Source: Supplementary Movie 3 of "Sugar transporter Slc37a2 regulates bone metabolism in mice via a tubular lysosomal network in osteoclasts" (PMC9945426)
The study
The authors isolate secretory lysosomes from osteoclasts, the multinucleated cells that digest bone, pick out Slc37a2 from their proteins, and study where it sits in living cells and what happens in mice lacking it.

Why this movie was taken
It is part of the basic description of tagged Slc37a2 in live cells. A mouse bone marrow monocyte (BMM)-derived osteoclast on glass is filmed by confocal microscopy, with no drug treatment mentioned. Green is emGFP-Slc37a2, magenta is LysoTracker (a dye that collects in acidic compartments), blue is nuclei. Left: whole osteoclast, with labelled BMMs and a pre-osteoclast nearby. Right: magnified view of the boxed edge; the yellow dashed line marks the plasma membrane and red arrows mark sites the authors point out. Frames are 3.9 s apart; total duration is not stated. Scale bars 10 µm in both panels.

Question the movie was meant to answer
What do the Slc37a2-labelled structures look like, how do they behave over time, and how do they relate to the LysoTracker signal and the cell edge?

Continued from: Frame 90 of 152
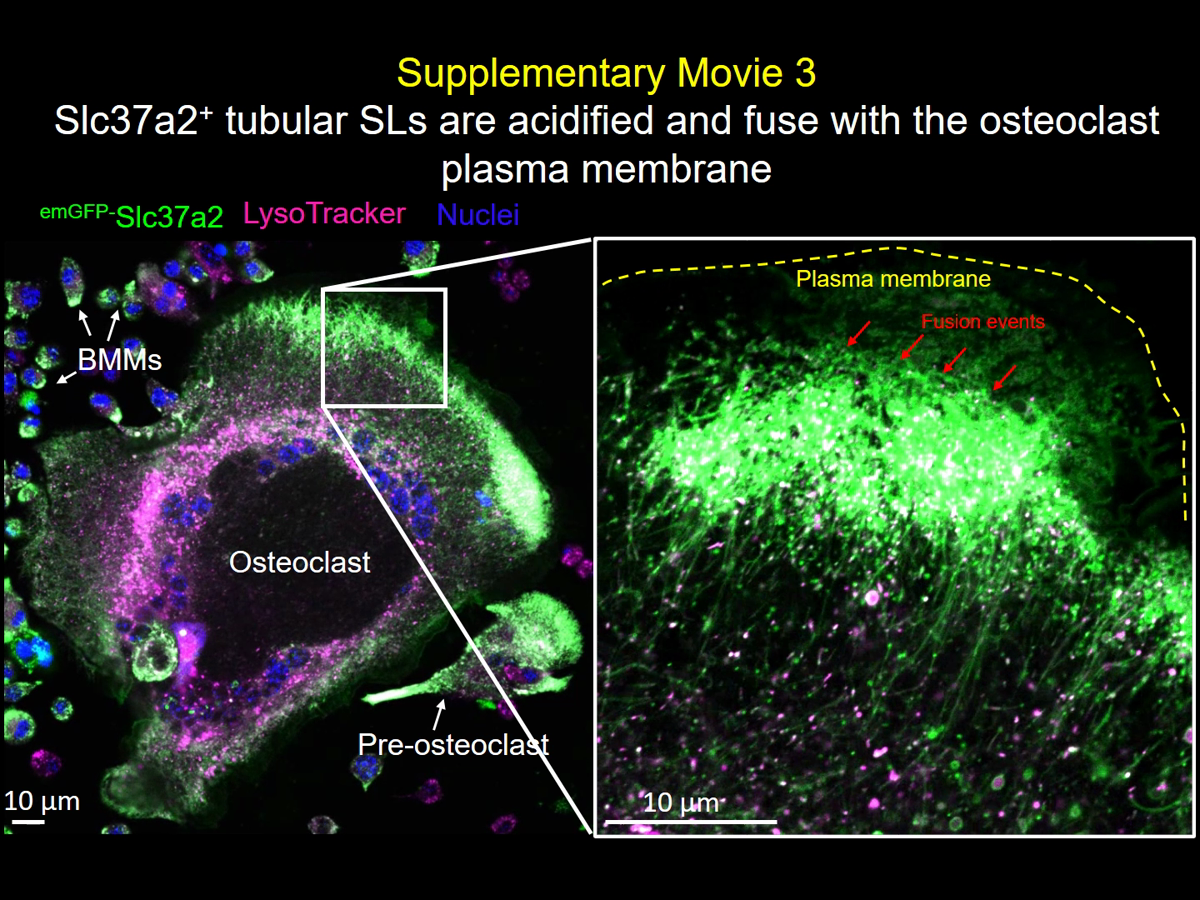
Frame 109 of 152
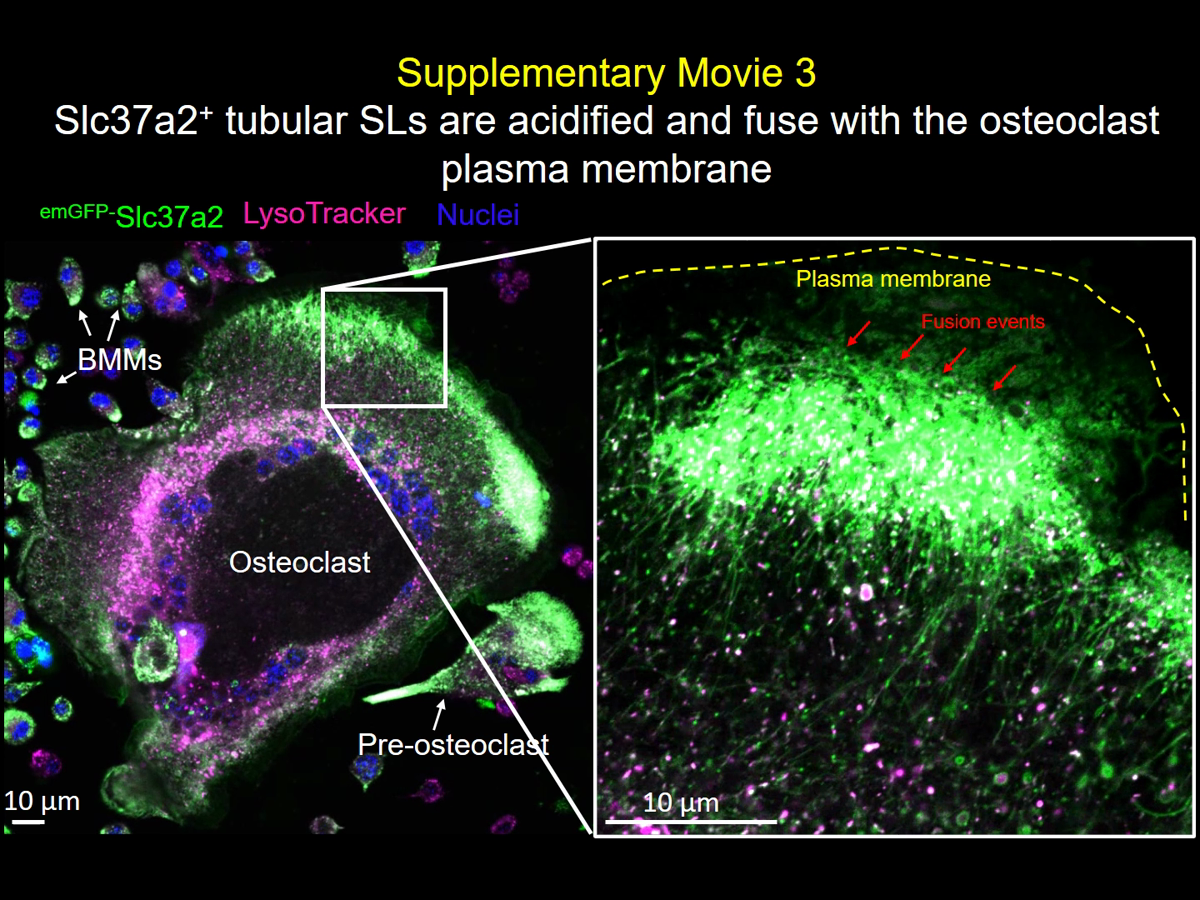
The osteoclast is knitting its two Slc37a2 masses into one nearly continuous peripheral band. Over about 27 s, Slc37a2 membrane fills the gap between them and many dark pockets within the first mass, so they now look like parts of one changing reservoir. Tubules arriving, spreading sideways or fusing could all close the gap; crowding below the resolution limit would look the same, and the brightest parts are too saturated for their membrane content to be compared.

The long bundles behind the second mass thin midway and regroup, while finer strands strengthen midway behind the first. At the inner end of one bundle, a rounded Slc37a2 body blurs into a faint patch that drifts outward along the bundle. It has probably moved out of the focal plane; nothing shows its membrane passing into the tubules.

A short rod carrying both markers appears briefly at the base of the first mass, showing that acidic compartments can be elongated too. The large acidic vesicle stays parked and LysoTracker-rich. The faint mesh beyond the arrows starts to dim while the band fills, so the two changes are not simply one overall rise in signal. Release at the arrowed tips remains unresolved.

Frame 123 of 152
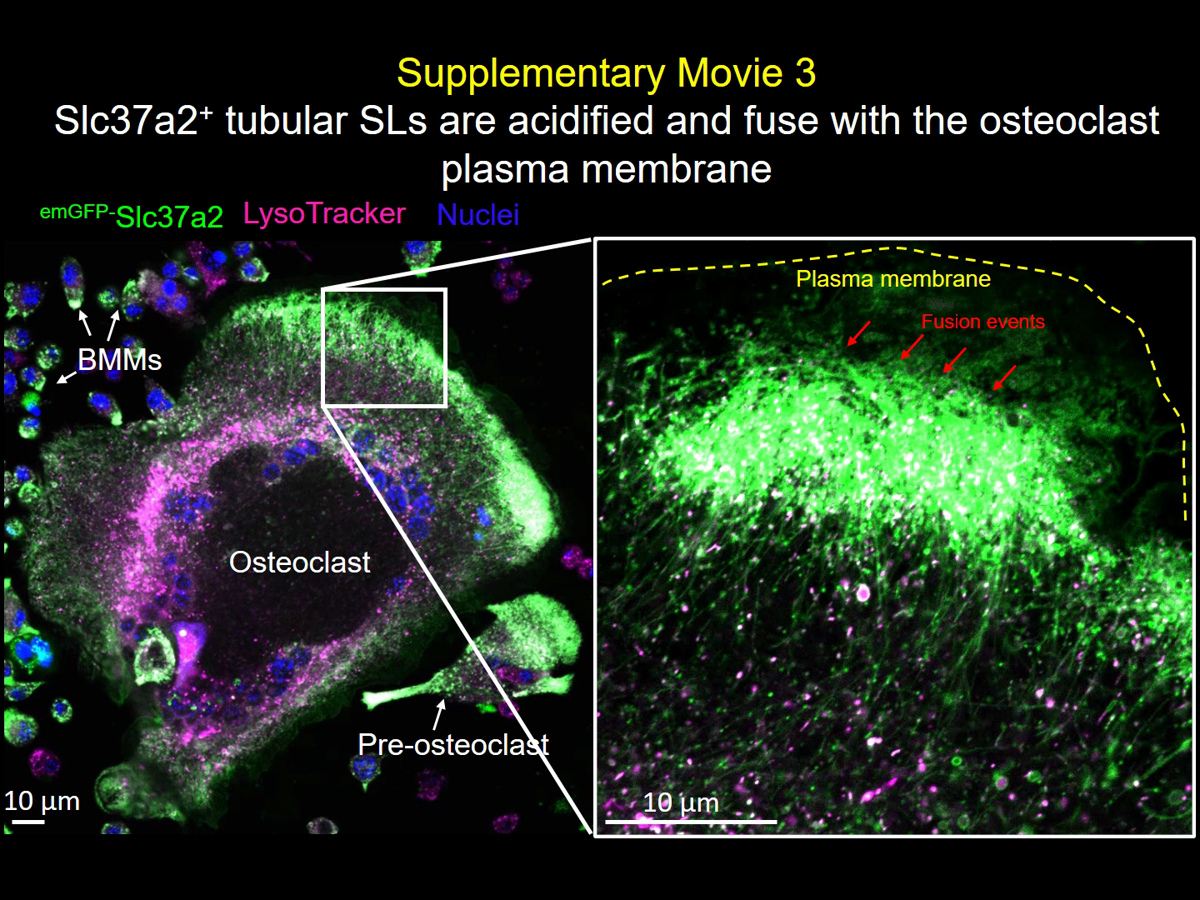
The osteoclast keeps its newly joined Slc37a2 band, and the tubules behind it turn over without a clear net loss. Over about 20 s, the gap between the two masses stays closed, so the joining has outlasted most earlier rearrangements. Strands behind both masses change course and continuity from image to image, yet their overall amount stays similar, which fits local extension and withdrawal in rough balance. No bulk inward or outward flow is resolved.

Beyond the arrowed tips the faint Slc37a2 mesh keeps dimming. A surface fold leaving the plane or thinning out would do this, as would retrieval of Slc37a2 from surface membrane.

Deeper in the cell, elongated LysoTracker structures with little Slc37a2 become distinct late on, so acidic compartments can again be stretched apart from the Slc37a2 network. The large acidic vesicle stays parked.

In the whole-cell view, nuclei, the Slc37a2-rich margin and the pre-osteoclast's process all jump at once because that view restarts from its first image. The jump is no sign of cell reshaping, and from here the overview and the enlarged edge no longer show the same moment. The arrowed tips still show no resolvable release.

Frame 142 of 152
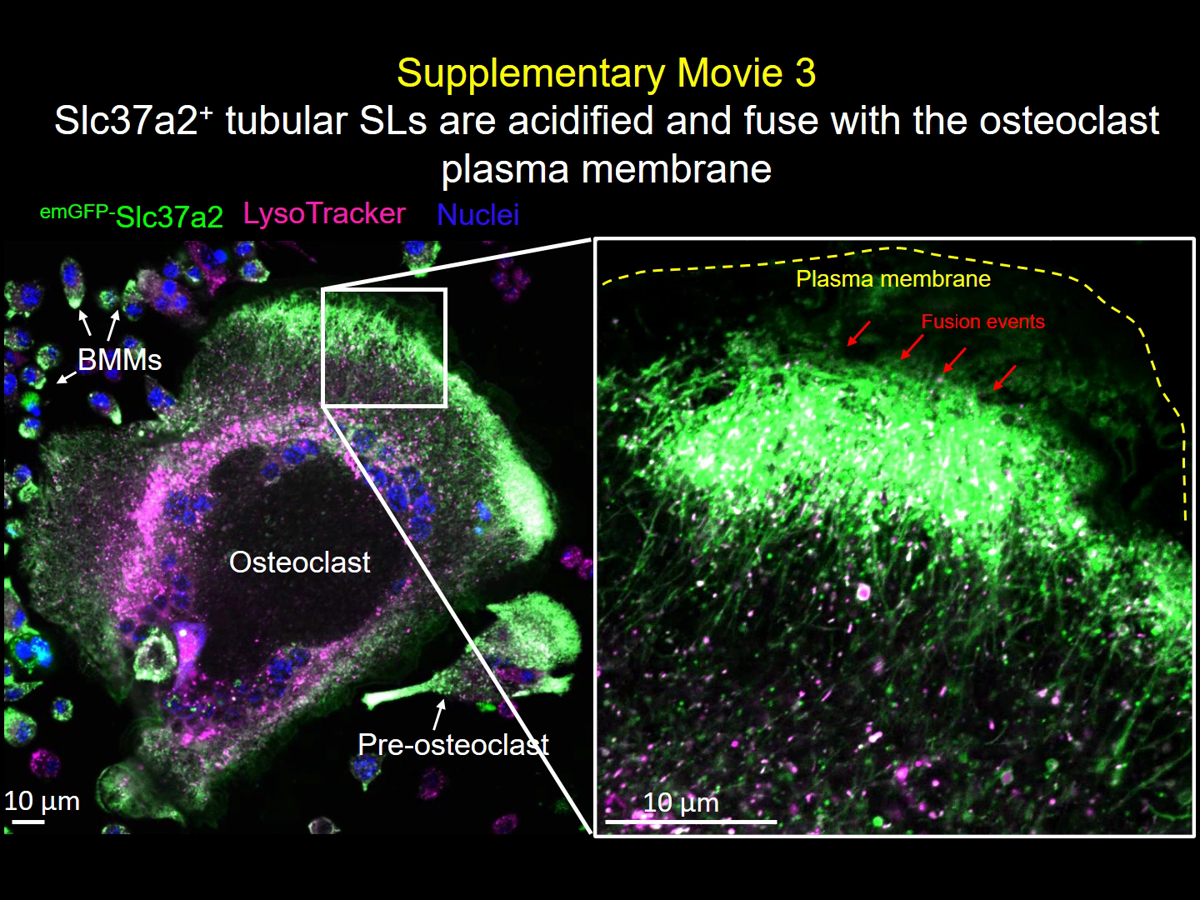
The osteoclast keeps its joined Slc37a2 band while the surface mesh beyond it fades and the outer flank is redrawn. Over about 27 s, fine, nearly parallel strands behind the first mass strengthen midway and fall back, and the longest strands deeper in the cell become fewer, so the tubules behind the band fluctuate without building up. On the outer flank of the first mass, longer and better-defined tubules form. Motors pulling membrane out along lasting tracks would explain such local growth from a band that stays full, though bundling or slight refocusing could add to it.

The acidic compartments deeper in the cell follow another course. Their elongated LysoTracker structures lengthen briefly, then give way to compact, bright bodies, as if stretched organelles recoiled or clustered. A blurred Slc37a2 body nearby sharpens and later fades, probably crossing the focal plane. The large acidic vesicle remains parked.

Beyond the first three arrowed sites the faint Slc37a2 mesh loses much of its brightness, and near the last one it becomes a smoother, dimmer sheet. A surface fold flattening or leaving the plane fits this better than continued delivery of Slc37a2, and no single tip visibly feeds it.

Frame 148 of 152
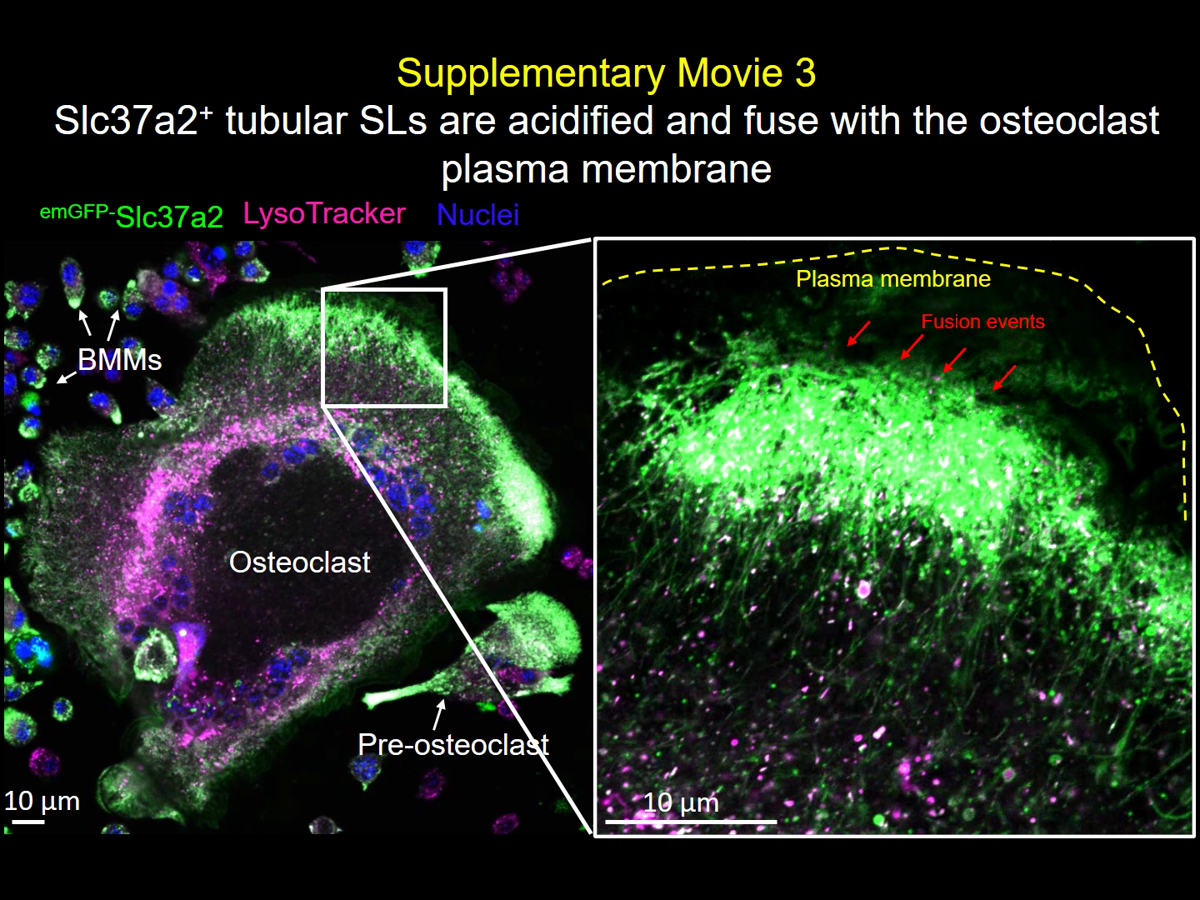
The osteoclast keeps redrawing the outer side of its joined Slc37a2 band while the band itself holds its place. Within about 8 s, tubules on the flank beyond the first arrowed site rearrange into somewhat thicker, branched shapes without a clear gain in signal, so existing membrane is probably being reshaped there by motors or by tubules bundling and separating. Fine strands still trail inward.

Between the band and the cell centre, a blurred LysoTracker body moves about 1 to 2 µm toward the periphery and fades. A run of roughly 0.2 µm per second fits transport along a track. It probably also leaves the focal plane, though losing acidity would look alike. The large acidic vesicle stays parked and bright.

The faint Slc37a2 sheet near the last arrowed site hardly changes in brightness or texture, so these few seconds neither strengthen nor weaken it as evidence for Slc37a2 in surface membrane. No arrowed tip visibly discharges.

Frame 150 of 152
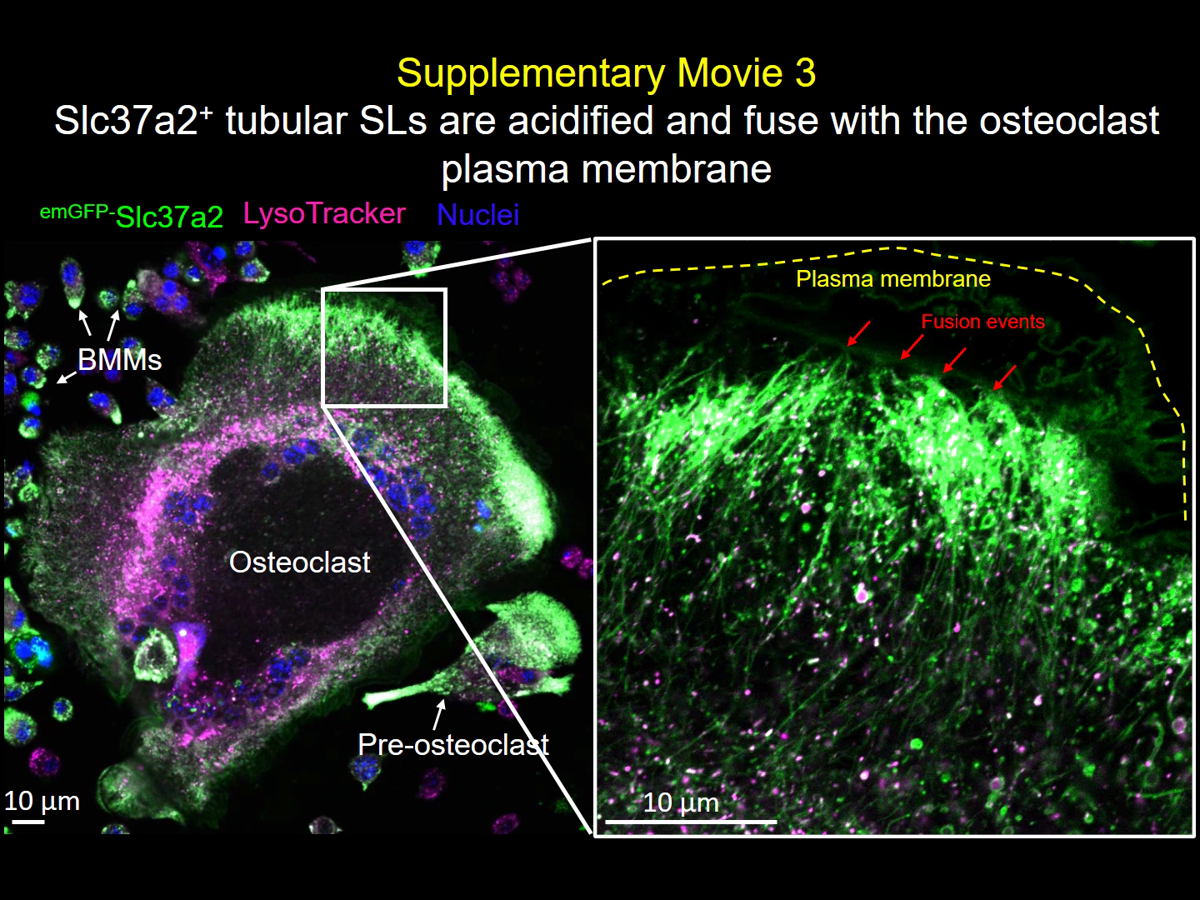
The osteoclast did not make this change: the joined Slc37a2 band becomes two masses with a clear gap, while strands, puncta and vesicles across the whole enlarged region are replaced at once. Even fast motors would not rearrange thousands of organelles together between two images. Every structure, including the parked round Slc37a2 vesicle and the short acidic rod deeper in the cell, is back as in the opening image, so the recording has returned to its start. The split is therefore not evidence of mass retraction or fusion.

The jump does offer a comparison across roughly 3.4 minutes. The cell began with separate masses and distinct radial tubules, several meeting a faint border at the arrows with a dark zone beyond, and finished with a continuous peripheral band and a faint Slc37a2 sheet over much of that zone. Net delivery, sideways spread or shifting surface folds could explain the filling. The large acidic, Slc37a2-rimmed vesicle occupies nearly the same place at both times, confirming how firmly it stays parked.

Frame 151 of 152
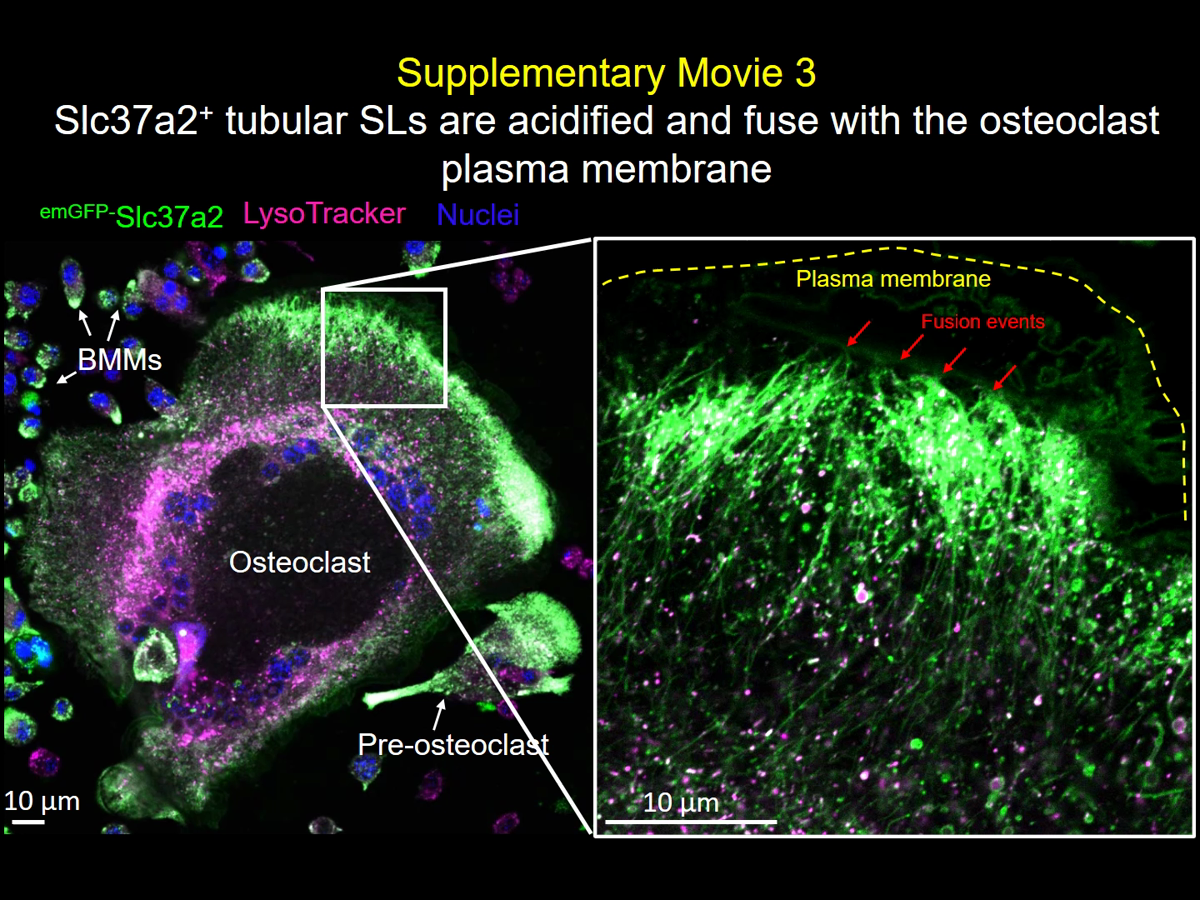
The osteoclast shows no new trafficking at its enlarged edge. Every Slc37a2 tubule, punctum and acidic vesicle there is unchanged, including the small LysoTracker spots that earlier shifted readily. The same opening image is simply being held, so no time passes in the cell and this does not mean that transport has paused.

In the whole-cell view, the fine pattern of LysoTracker puncta and peripheral Slc37a2 differs slightly, while the nuclei, the perinuclear acidic belt, the Slc37a2-rich margin and the neighbouring BMMs keep their places. This is one ordinary step in that view's own replay, already shown earlier, so it reports fine organelle movement within a stable cell layout that is not new. It adds no evidence for or against fusion at the arrowed tips.

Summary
Osteoclasts keep acid hydrolases in secretory lysosomes. In other work, these are carried to the bone-facing ruffled border and fuse there (PMC11335558). This cell, on glass, keeps LysoTracker-rich organelles around its nuclei and an Slc37a2-rich tubule network near its edge.

The movie holds 54 separate images of the enlarged edge, each shown for two or three frames, so at 3.9 s apart the usable record lasts about 3.4 min. At the start, the edge holds two dense masses with long radial tubules, several meeting a faint Slc37a2-lined border beside a dark zone. One fine tubule stays against that border for about 30 s, then parts from it by 0.7 min (frame 29). From 1.0 to 1.7 min (frames 43 to 73) a faint Slc37a2 veil covers the dark zone. It is brightest near 2.0 min (frame 84) and later dims. Tubules thin and return, with long inward bundles at 2.1 min (frame 90). The gap between the masses fills gradually and is nearly closed by 2.5 min (frame 109), and the band stays joined to the end. Motors on lasting microtubule tracks probably drive this turnover, but neither was labelled. The large acidic, Slc37a2-rimmed vesicle stays within about 1 µm throughout. The return to two masses at frame 150 is the recording looping. The whole-cell view loops separately at frame 117.

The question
The movie answers partly. It clearly shows Slc37a2 on long, sometimes branched tubules, puncta and rimmed vesicles (frames 1, 73 and 90), and their constant remodelling within a persistent peripheral network. LysoTracker overlaps Slc37a2 in spots, in the rod and in the large vesicle, so some compartments are acidic, but many tubules show little dye here. Some acidic structures have little Slc37a2; they elongate deep in the cell (frames 120 to 125) and then become compact. The arrowed tips end 5 to 7 µm inside the drawn outline but meet the faint border, which may be surface membrane in this plane. The authors label these sites fusion events. I could see lasting contact at the first site (frames 1 to 24), but no tip discharging LysoTracker or flaring into the border, so docking and fusion cannot be told apart.

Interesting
First, the veil spreads over the dark zone within about 40 s and then fades. It follows the tip contacts, so delivered Slc37a2 could contribute, but it brightens along the whole margin, so a surface fold moving into the plane is at least as likely. I am confident of the spread, not of its cause. A surface-membrane dye with z-stacks, and a pH-sensitive tag facing the lumen of Slc37a2 organelles, would separate the two.

Second, the two masses fill into one band. Slc37a2 membrane may arrive faster than it leaves, or spread sideways. The filling is clear, but the bright parts are saturated, so its amount is not known. Photoactivating Slc37a2 deeper in the cell would test delivery.

Third, acidic bodies park and can be released. The large vesicle stays put while a LysoTracker-positive cap comes and goes and is drawn out before vanishing (frames 77 to 88), and the deep rod, still for about 70 s, then moves outward at about 0.1 µm per second (frames 51 to 59). The vesicle may be tethered, and a source of tubules; that role is a guess. Photobleaching its rim and labelling microtubules and actin would test both.

